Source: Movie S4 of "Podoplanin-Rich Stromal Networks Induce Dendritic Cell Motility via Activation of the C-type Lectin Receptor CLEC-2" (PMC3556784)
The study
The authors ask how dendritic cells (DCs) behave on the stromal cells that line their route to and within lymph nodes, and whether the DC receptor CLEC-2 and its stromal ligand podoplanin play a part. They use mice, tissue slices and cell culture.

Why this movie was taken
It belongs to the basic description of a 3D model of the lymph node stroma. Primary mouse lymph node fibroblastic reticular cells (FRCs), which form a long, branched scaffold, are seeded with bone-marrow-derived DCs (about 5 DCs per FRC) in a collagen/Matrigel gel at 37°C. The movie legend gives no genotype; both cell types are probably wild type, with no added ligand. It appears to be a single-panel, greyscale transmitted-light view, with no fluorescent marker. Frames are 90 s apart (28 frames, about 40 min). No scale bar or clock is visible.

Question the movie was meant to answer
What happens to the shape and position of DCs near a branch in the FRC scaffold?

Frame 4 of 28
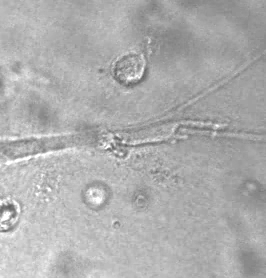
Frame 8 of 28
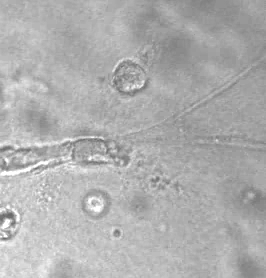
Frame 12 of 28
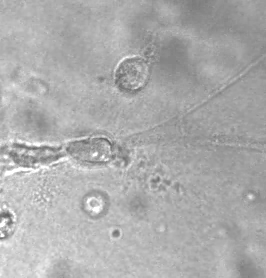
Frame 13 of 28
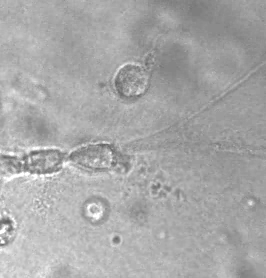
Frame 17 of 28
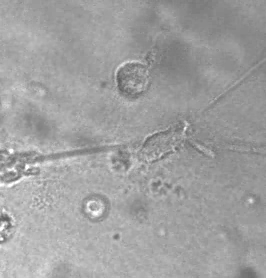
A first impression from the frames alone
Two DCs meet head-on on one FRC strand and both reverse, the trunk cell leaving first. Seen: the fork DC docks against the trunk material (frame 6). The two bodies share a narrow waist (frames 9-13). The trunk body then withdraws by most of a rounded-DC diameter in one 90 s interval (13 to 14), while the fork DC's facing edge barely moves. The fork DC builds protrusions on its opposite side only afterwards (15-16) and leaves toward the arms. Inference: on a nearly one-dimensional track, contact may act as a repolarising cue, like contact inhibition of locomotion. That would be a traffic rule for DCs that cannot pass each other on a strand. The staggered order suggests one cell gives way and the other then follows its own new front, rather than a simultaneous recoil. Chance reversal remains possible with one event, since DCs also shuttle without contact.

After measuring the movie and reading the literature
Two immune cells meet, then both back away
In one filmed meeting, two dendritic cells on a strand of a supporting cell touch for several minutes and then part, but the right-hand one gives ground first, and since the authors already report that these cells wander back and forth, touch need not be the cause.

The test that would decide whether contact makes dendritic cells (DCs) turn, comparing reversals after contact with those of solitary cells, was not run: this material holds 1 clear encounter (2 cells) and 1 ambiguous one. So the cause is untested.

The meeting is real. After correcting for drift with a tracked bead and checking debris, the right-hand DC moves left off the fork and docks on the trunk by frame 6. A second granular body lies to its left, joined by a narrow waist. Between frames 13 and 14 the trunk body's front falls back 22 pixels, roughly 0.6 of a rounded DC, baring a thin strand. The fork DC then spreads toward the arms and leaves (frames 15-16).

The order is not as described. Both edges of the fork DC shift right by 8 pixels from frame 11 to 13, before the trunk cell snaps back, and its facing edge moves 10 more in the interval when it was said to stay still. An earlier start is not secure: template matching suggests it, but with modest scores and no movement of the far edge. The trunk front's apparent 21-pixel advance at frames 11-12 may be body filling an existing process. Frame 13 also has a stage jump. Contact onset cannot be timed, because the strand is already thick before docking and thins once both have gone.

Against a contact signal: in Movie S5 one DC turns with no DC in front of it, though at debris, and DCs lie side by side or abut for several frames. The trunk cell's front also extends and withdraws with its partner over 100 pixels away. For it: 2 of 2 cells here turn within a few frames of each other, and one S5 cell appears to turn after merging with a cluster, identity lost. CLEC-2-deficient DCs stay in contact but barely move, so they are no test.

The paper states that DCs 'migrated back and forth along FRC scaffolds' without direction and plots folded tracks (Fig. 6, S4). Figure S4D shows two labelled DCs in contact, parted, and one turning back toward the other. Head-on reversal on lines is established for neural crest cells; hemocytes repel with synchronous retraction, unlike this staggered parting. I found no paper on it for DCs on stroma, in limited searches.

Verdict: encounter and both departures confirmed, 'trunk first' not, contact inhibition untested. Ordinary shuttling, perhaps with blocking, is the best account (about 65%). What is left as new is one described encounter.

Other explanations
(1) Contact inhibition of locomotion / contact-triggered repolarisation, ~20%. For: narrow track, 2 of 2 cells reverse, trunk recoil is the largest step in frames 6-14. Against: contact lasts about 4-8 frames (6-12 min); separation is staggered, whereas hemocyte CIL separates synchronously (opened); 1 clear event; at least 1 reversal in S5 without a DC contact in front. (2) Mechanical blocking or pushing, ~10%. For: the thick trunk body moves +21 px as both fork edges move +6 px (11-12). Against: that +21 px may be filling of an existing process; no force is measured. (3) The trunk 'cell' is FRC body or sheath, or both bodies are one stretched cell, ~5%. For: no markers, wide strand in f1-6. Against: two granular bodies with separate closed outlines at f12-14 that part cleanly over a bare thin strand. (4) Drift or focus artefact: rejected for the separation (bead and debris controls); the jump at f13 does limit edge readings there.

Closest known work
Nearest opened: PMC3556784 (source): same cells and assay, back-and-forth migration stated and plotted; DC-DC contact not analysed. Next, PMC3773336 (opened): neural crest cells on 1D lines collide head-on and reverse, stick or walk past; same geometry and outcomes, different cell and many collisions; stresses that changes can arise by chance and must be tied to collision. PMC4398973 (opened): Drosophila hemocyte CIL with synchronous lamellar retraction before new protrusions; separation here is staggered. PMC5161303 (not opened, abstract only): model of collisions on linear patterns. PMC2872918 (macrophage contact repulsion, cited in PMC3773336): could not be opened. Left as new: one described DC-DC encounter on an FRC strand, with its order of parting; no rule. My searches found no paper on DC-DC contact inhibition on FRC strands, covering only open titles and abstracts.

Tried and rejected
Whole-frame phase correlation was inconsistent, so bead tracking was used. The straightened kymograph shows approach and departure but not edges precise enough to time onset. Automatic strand width is unreliable where a body covers the strand, so only f1-6 and f14-21 at x 60-72 were used. Drift or focus as the cause of the snap-back was rejected. Automatic sizing of the bystander DC failed; its ~36 px diameter is read off the image. My own earlier claim that the fork DC backs off from frame 9 is withdrawn; only f11-13 is supported by both edges. A reversal-rate test was not run: too few independent encounters and ambiguous identities in S5.

